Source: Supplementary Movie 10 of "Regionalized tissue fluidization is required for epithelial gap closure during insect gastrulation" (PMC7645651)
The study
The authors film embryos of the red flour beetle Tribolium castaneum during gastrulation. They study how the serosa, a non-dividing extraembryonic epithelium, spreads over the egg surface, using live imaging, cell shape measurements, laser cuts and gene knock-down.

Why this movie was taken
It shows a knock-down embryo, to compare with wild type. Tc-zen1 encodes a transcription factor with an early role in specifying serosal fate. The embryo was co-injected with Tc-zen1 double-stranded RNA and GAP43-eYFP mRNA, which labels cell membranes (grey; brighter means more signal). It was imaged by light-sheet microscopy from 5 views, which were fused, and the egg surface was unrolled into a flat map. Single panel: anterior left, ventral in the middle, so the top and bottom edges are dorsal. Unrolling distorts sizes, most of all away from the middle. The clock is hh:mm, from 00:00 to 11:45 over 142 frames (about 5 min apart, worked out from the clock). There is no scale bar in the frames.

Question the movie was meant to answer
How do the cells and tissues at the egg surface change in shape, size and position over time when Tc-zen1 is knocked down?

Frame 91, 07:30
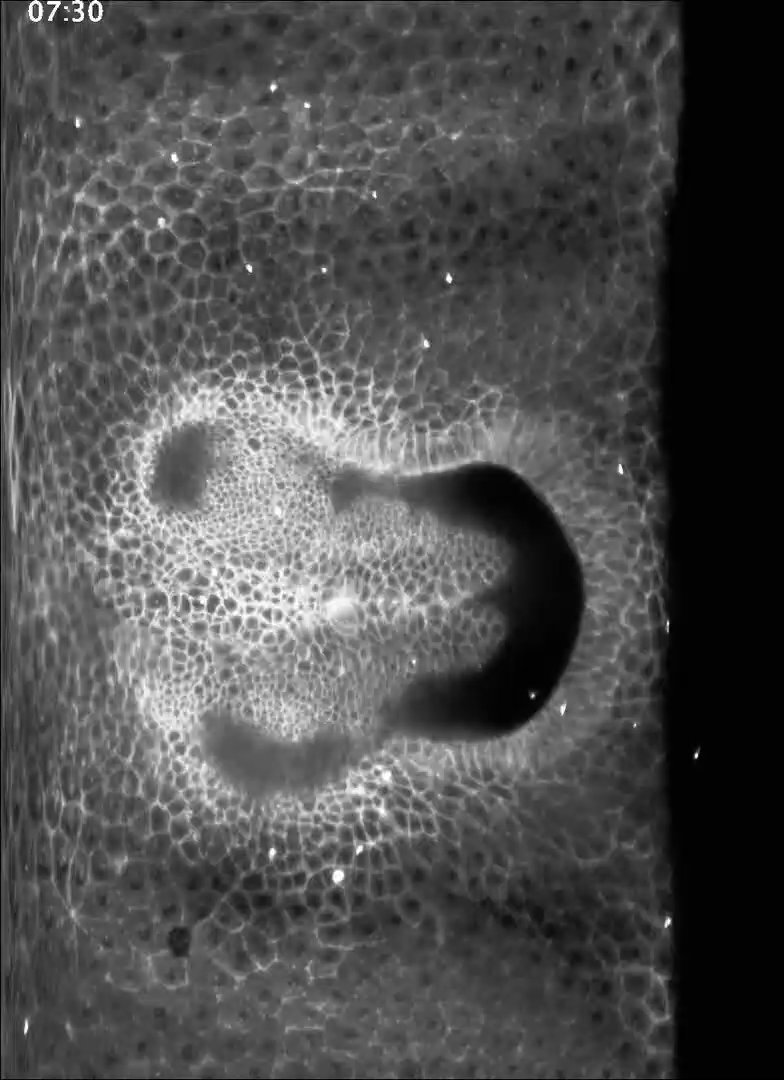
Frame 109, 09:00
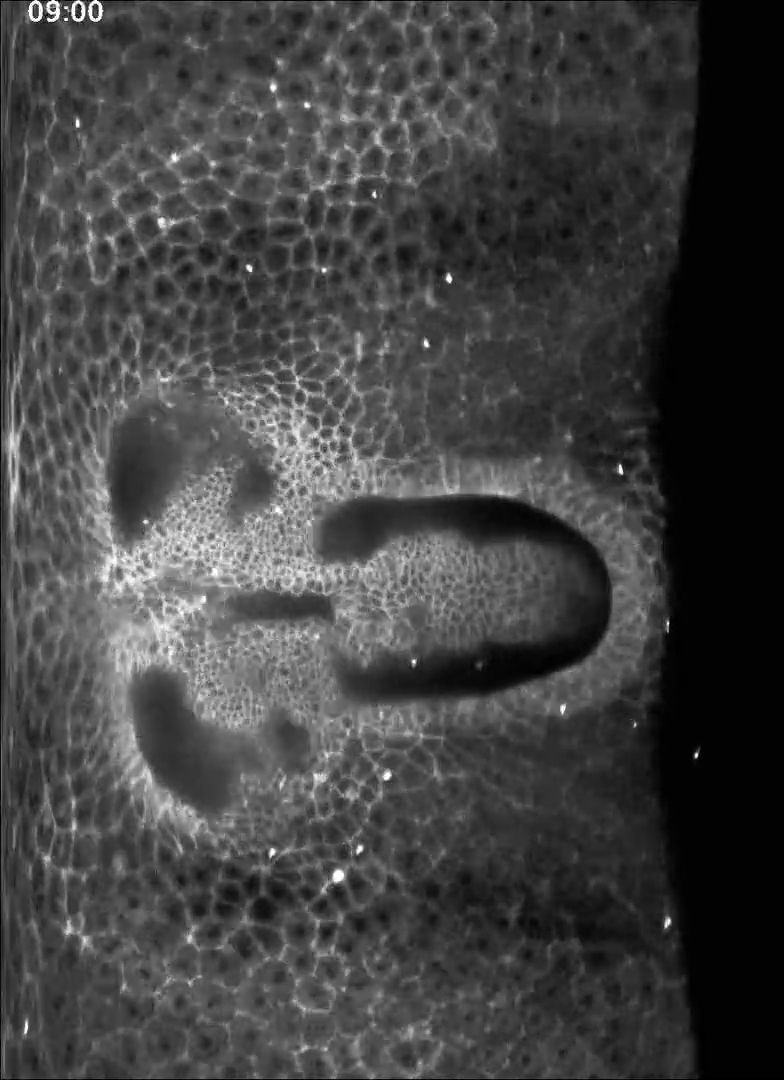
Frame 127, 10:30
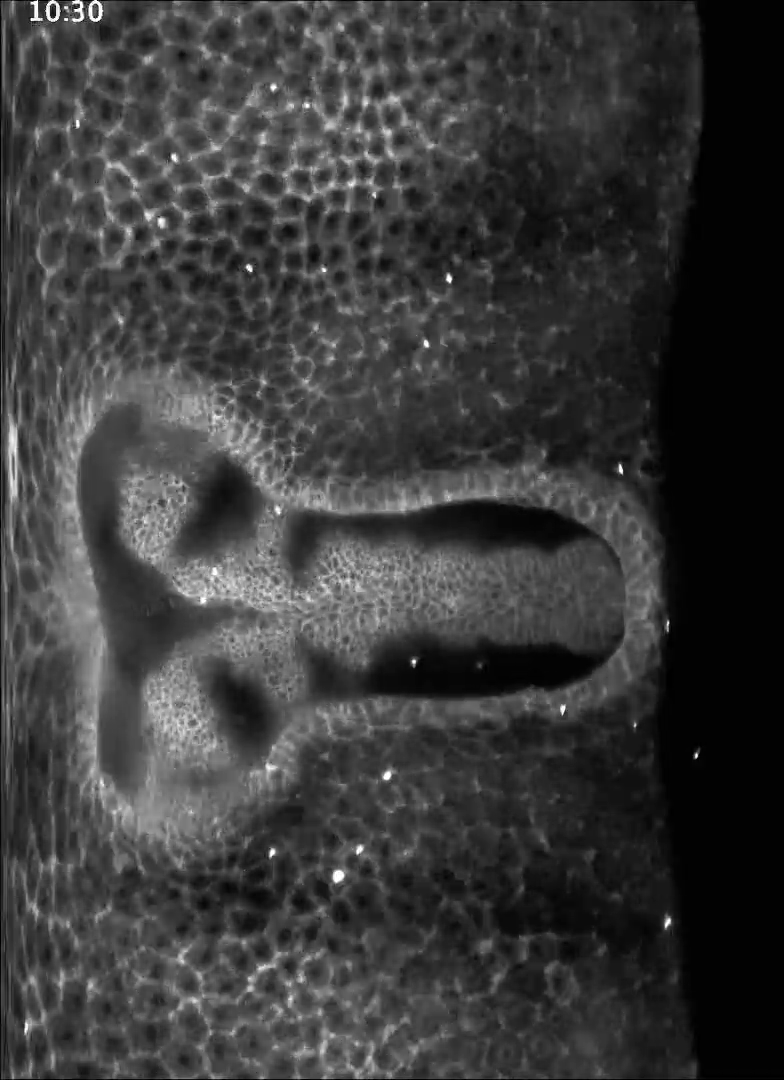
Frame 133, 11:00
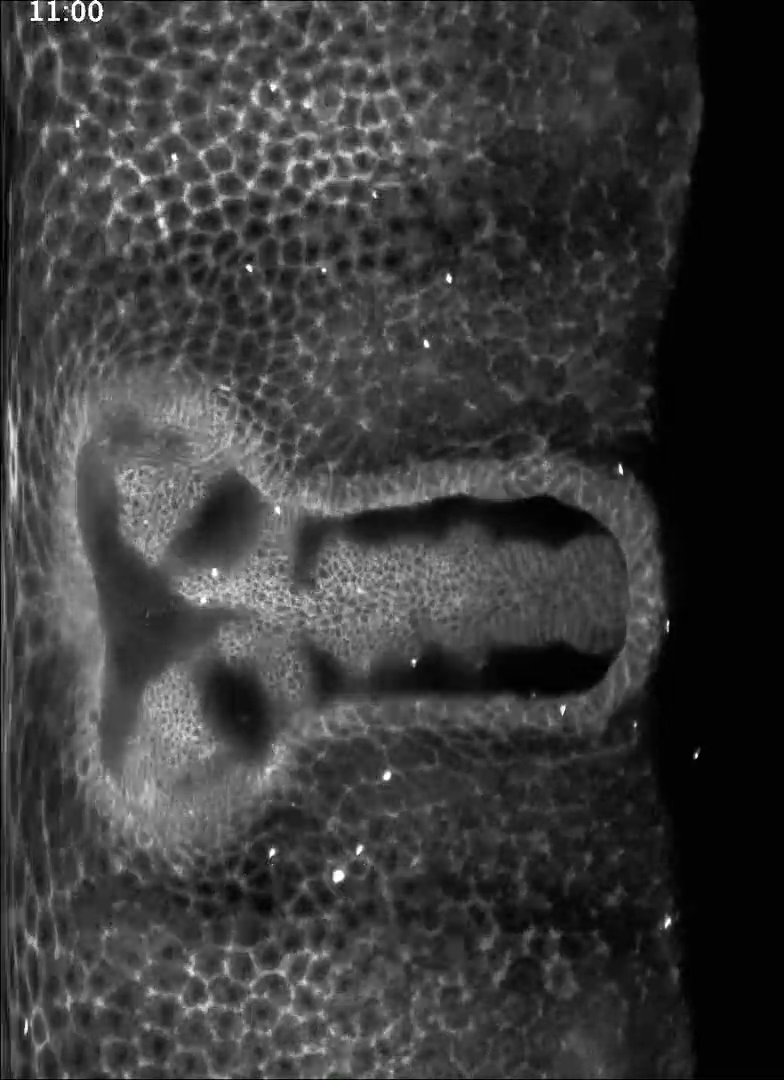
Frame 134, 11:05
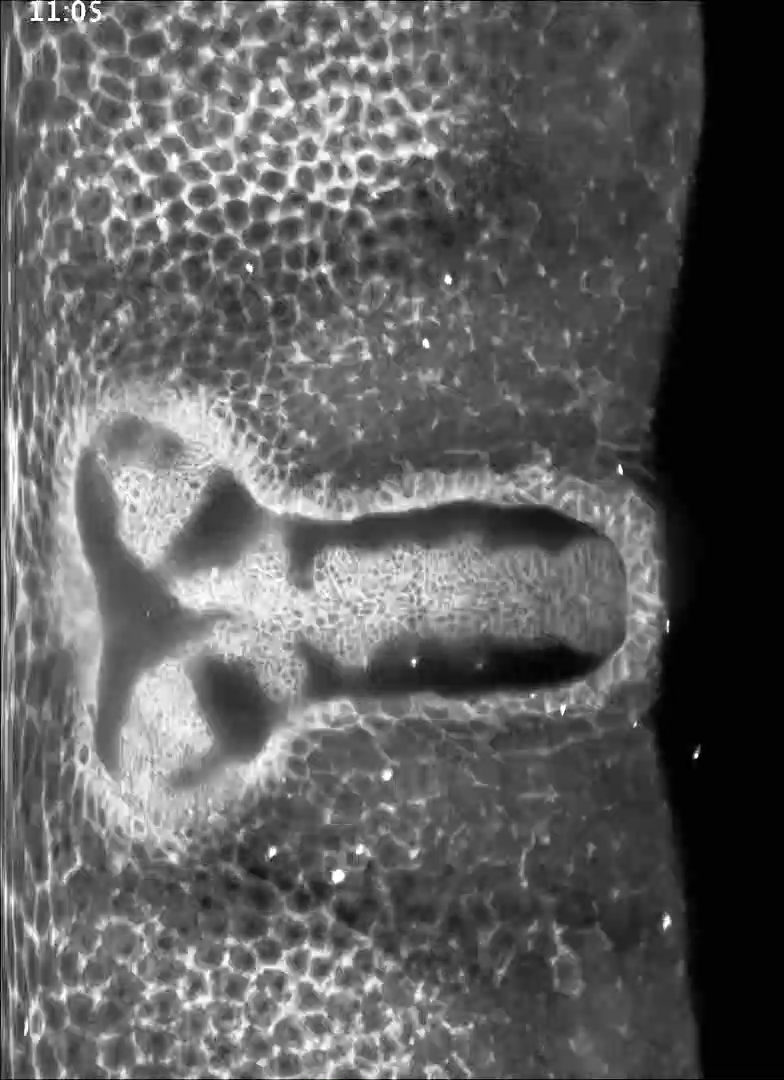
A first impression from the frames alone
The posterior rim closes for about an hour, then gives back most of its gain. Seen: tissue encloses the pit behind at about 06:30, the rim advances anteriorly until about 07:30, then moves back toward the pole as the tail lengthens, and it stays parked next to the tail from about 10:00. Known: in wild type the serosal window shrinks and closes. Inference: starting the posterior fold and holding it may be separable, with the start coming from rudiment condensation and pit bending, and the holding needing a spreading serosa or a contractile edge. The tail may simply push the rim, or the whole egg content may shift.

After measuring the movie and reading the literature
A posterior membrane fold advances, then half-retreats
In one beetle embryo with the serosa gene knocked down, the fold that should cover the tail advances for about an hour and then slips back about halfway as the tail lengthens, but the only other knock-down embryo checked does not appear to do this.

What counts against the claim comes first. The reversal is seen in 1 of 2 knock-down embryos checked. In the other (Movie 9, parental RNAi, side view) the rim at the ventral margin appears to keep advancing while the germband lengthens. That was judged by eye and rotation could contribute, but it is no repeat. Cause is untested: there are no cuts, myosin images or 3D tracks of this embryo.

In wild type, a posterior fold of extraembryonic tissue sweeps over the tail and the serosal window closes. In this Tc-zen1 knock-down the rim travels about 86 px forward between 06:25 and 07:15-07:30, then about 44 px back, levelling off at about 10:45. That is half the gain, not most of it. Four of four tracked rim patches move back 21-33 px, a patch near the pole only 8 px, and a fixed debris spot stays put. Egg drift does not explain it, although the dorsal map edge shifts about 15 px, so local mapping changes remain possible.

Two measurements change its meaning. The sides keep closing as the lip goes back: width falls from 264 to 186 px between 07:30 and 09:50. Posterior sector area is flat to about 09:00, then rises by about 25-30%. So the opening is first reshaped and only later partly reopened. Second, tail and rim turn posteriorly within 10-15 min of each other across a clear gap of 73-78 px, meeting only at about 09:10. The tail does not start by shoving the rim at the surface. The reading I prefer, at about 0.5, is that germband extension deforms the unsealed fold through deeper continuous tissue; this is inference, and Movie 9 shows that extension alone is not sufficient.

No reversal is seen in 3 of 3 wild-type movies (2, 3, 5). Since the serosa-depleted Movie 9 embryo also lacks it, 'holding the fold needs serosa' is not supported.

The paper says the movement 'halted' and the window failed to form and close. Fig. 5e includes stills spanning the retreat, uncommented. Supplementary Fig. 3B was not viewed. The nearest paper opened, PMC6794076, already reports that the fold starts without serosa and fails to enclose the embryo. Strong knock-downs usually keep an extensive ventral pouch (PMC11274815), resembling Movie 9. What is left as new is one embryo's half-retreat with narrowing sides. I class it as a variable instance of known incomplete folding. Scoring lip position relative to the tail tip at the start of extension, in several knock-downs, would test whether it predicts retreat.

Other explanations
1. Tail tip pushes the rim directly at the surface: gap 73-78 px at onset, contact only at about 09:10. Probability 0.08 as the trigger; a push through deeper tissue or yolk is part of the main explanation and untested. It could still contribute after 09:10.
2. Whole-egg or map shift: debris spot fixed, midline pole edge fixed, rim band compressed. The dorsal edge shift of about 15 px means local changes of the mapped layer are not excluded. Probability 0.1.
3. Dorsal/posterior amnion pulls the lip back by contraction or relaxation: not excluded. Narrowing sides speak against it early; the late rise in sector area fits it. Dorsal tracks are too poor to decide. Probability 0.2.
4. Injection or imaging damage, or individual variation in this embryo: not excluded and can combine with any of the above. Published strong knock-downs usually keep an extensive ventral pouch (PMC11274815), which this embryo lacks by the end of the movie. Remaining probability about 0.12 as the sole cause.

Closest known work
Nearest: PMC6794076 (opened; Fog in Tribolium): Tc-zen1 knock-down leaves pit and fold initiation intact and the fold fails to encapsulate the embryo, attributed to lack of serosa. Same: fold starts, does not finish. Left as new: in one embryo the lip retreats about half its advance, with the sides still closing.
PMC11274815 (opened; Tc-zen1 dilution series, live imaging): partial enclosure by amnion folds, delayed folding, extensive persistent ventral pouch. Resembles Movie 9 more than Movie 10. No early retreat in the passages read; its movies were not seen and could show one.
PMC3828757 (opened): the knock-down fold pulls up dorsally, but at dorsal closure, much later.
PMC6047830 (opened): wild-type germband after window closure; the search word zen1 gave no passage.
van der Zee 2005, Handel 2000 and Benton 2013 were not opened.

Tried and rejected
Drift or map shift (unlikely). Relabelled contour (4 of 4 rim patches reverse). Surface contact as trigger (gap measured). Simple reopening from the start (sides narrow, area flat to about 09:00), though net reopening follows. Dropped measurements: 4 of 5 debris spots could not be followed by brightest pixel; dorsal patch tracks (correlation minima -0.03 to 0.37); the lower flank track stuck on a fixed spot; early edge-finder values before frame 81 caught other edges; column widths at frames 81-86 partly wrong. Wild-type Movie 5 saturates on the midline kymograph and Movie 2 is covered by colour overlay, so the wild-type absence rests on kymographs plus frames. The Movie 9 rim was read by eye at the egg's ventral margin; rotation not excluded.

